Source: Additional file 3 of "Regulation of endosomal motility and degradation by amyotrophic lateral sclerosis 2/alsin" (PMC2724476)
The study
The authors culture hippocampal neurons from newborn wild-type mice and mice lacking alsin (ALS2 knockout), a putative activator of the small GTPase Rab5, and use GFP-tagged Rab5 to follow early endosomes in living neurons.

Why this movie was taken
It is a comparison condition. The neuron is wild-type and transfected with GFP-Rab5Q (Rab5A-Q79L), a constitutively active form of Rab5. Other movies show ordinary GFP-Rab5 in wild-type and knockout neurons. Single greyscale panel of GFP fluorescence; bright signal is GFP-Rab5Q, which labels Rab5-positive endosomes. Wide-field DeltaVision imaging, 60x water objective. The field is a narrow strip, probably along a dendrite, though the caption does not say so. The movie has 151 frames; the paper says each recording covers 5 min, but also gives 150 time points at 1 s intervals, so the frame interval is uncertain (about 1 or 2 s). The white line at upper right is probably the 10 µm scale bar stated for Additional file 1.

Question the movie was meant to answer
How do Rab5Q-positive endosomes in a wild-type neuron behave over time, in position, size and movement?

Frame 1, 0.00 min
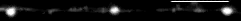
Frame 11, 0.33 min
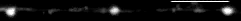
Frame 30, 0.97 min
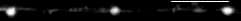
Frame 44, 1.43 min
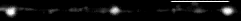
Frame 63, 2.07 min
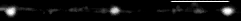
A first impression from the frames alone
Locked-active Rab5 gives large, arrested endosome-like bodies, resembling the loss of a Rab5 activator. Seen: all three bodies keep their places and sizes throughout, with no run, fusion or fission. Established: Q79L blocks GTP hydrolysis and enlarges early endosomes, and Rab5 overactivation enlarges and stalls endosomes in cortical neurons (PMC4721948). From the earlier notes: a wild-type neurite with ordinary GFP-Rab5 carries an endosome about 25 µm, while an alsin-knockout neurite holds large, nearly stationary bodies. If alsin simply loads Rab5 with GTP, losing it should look opposite to Rab5Q, but the two look alike. Inference: motility may need Rab5 to cycle, or alsin loss may raise Rab5 activity indirectly, or two different routes may end in the same jam.

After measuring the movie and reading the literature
Locked-on Rab5 freezes endosomes; the paper says so
In one nerve-cell branch, all three large blobs carrying always-active Rab5 stay put for the whole recording, much like those in two recordings of cells lacking alsin, and the source paper already reports, plots and discusses that similarity.

The source paper already makes this finding. The movie shows one neurite of a wild-type mouse neuron making GFP-Rab5Q, a Rab5 held in its active form. Three bright bodies sit along it, and 3 of 3 stay where they are. Their centres shift by less than 0.08 um over the recording and their measured areas hardly change; smoothed tracks range over 0.07-0.11 um. Two fainter structures followed between them are equally still. Frames are not repeated. Two bodies are clipped at white, so constancy of size is best shown by the middle one, about 1.3 um long.

The stillness is not a failure to detect movement. The same detector finds 0 of 16 tracks ranging over 1 um here, but 11 of 35 in wild-type GFP-Rab5 and 9 of 19 in the knockout given alsin back. The two movies lacking alsin give 2 of 29 and 0 of 14; I did not check whether those two are linking errors. Spots added by computer are found down to about 10 grey levels when slow and 15 when fast; dimmer ones are missed.

Three limits apply. There is one Rab5Q movie. Enlargement by Rab5Q cannot be judged from these strips, because wild-type bodies here are as wide (1.0-1.5 um) and contrast differs. No cause was tested: Rab5-GTP, fusion and cycling are unmeasured.

The resemblance to alsin loss is the paper's own argument. The abstract states it, the Results cite this movie for it, and Fig 3C and F show it. The puzzle that losing an activator looks like too much activity is discussed: the authors propose that alsin restrains Rab5, and admit a conflicting cell-free fusion result. The GDP-locked control is in Fig 2 for morphology, not motion.

That overactive Rab5 leaves large stalled endosomes agrees with later work in cortical neurons. That alsin loss raises Rab5 output is about even odds, since another group models alsin loss as reduced fusion. Size drag may be a main step; one body about 1.2 um wide moved about 2 um in the rescued knockout, a weak exception. I first read it as 4 um and a fusion, and withdraw that. Whether movement needs Rab5 to cycle, or two faults end in the same jam, cannot be told here.

Verdict: a real observation, rightly seen, already published. Nothing is left as new.

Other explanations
Percentages are not exclusive. 
1. Two different routes to the same jam, e.g. alsin as a Rac1 or transport scaffold: about 30%. For: the paper raises a scaffold role. Against: S34N, if taken at face value. Not testable here. 
2. Size alone stalls bodies by drag: about 45% as a main step. For: a check. Against, weakly: in knockout+ALS2 one body about 7 px (1.2 um) wide moved about 12 px (2 um) from frame 31 to 51 before meeting its neighbour (1 body). I earlier took this as one large body travelling 4 um; frames show it began as two touching bodies, and its identity is lost after contact. 
3. Movement needs Rab5 to cycle: about 20%; not separated from 2 by any movie. 
4. Unhealthy or overloaded neurite: about 15% for this movie. No viability mark in the field; Fig 3F (n>30) argues against it as the whole story. 
5. Display clipping hides dim movers: about 15%; only those above about 10-15 grey are excluded. It would not alter the three bodies. 
6. Repeated frames: rejected.

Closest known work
PMC2724476 (source, opened): same experiment, result, comparison and paradox. Nothing is left as new. 
PMC4721948 (opened by passages), nearest outside paper: Q79L Rab5, or APP plus Rab5, enlarges, slows and stalls endosomes in cultured neurons; stationary ones are larger. Differs: APP/APPL1 route, not alsin. 
PMC2842444 (opened by passages): models alsin loss as reduced endosome fusion, the opposite sign; SOD1 mice, fibroblasts and cell lines; no Rab5 movement in the passages read. 
PMC8773251 (review, opened by passages): repeats enlarged, slow Rab5 endosomes in knockout neurons and RLD as negative regulator. 
Found, not opened: PMC6385319 (normal Rab5 motility in hippocampal axons), PMC5847334 and PMC7749157 (alsin as Rab5 activator).

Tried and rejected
Repeated frames (none). Hidden movers (none above about 10-15 grey; 5 grey not reliably detectable). Dim signal fading while bright bodies hold: not pursued, as saturation, offset and bleaching can explain it. Size comparison across movies: rejected as proof because contrast and clipping differ and wild-type bodies overlap in width. My own reading of a large body travelling 4 um and fusing in S4: withdrawn; two touching bodies at the start, about 2 um before contact, and two partly separate bodies again at frame 151, so contact is not proven fusion. Speed check: static bodies here give 0.007-0.010 um/s by centroid and 0.04-0.06 um/s by brightest pixel at 2 s/frame, so the published 0.03 um/s may lie at the measuring floor; my centroid path speed for seeded wild-type bodies was only 0.03-0.04 um/s, so I did not reproduce 0.29 um/s, having seeded persistent bright bodies rather than runners.

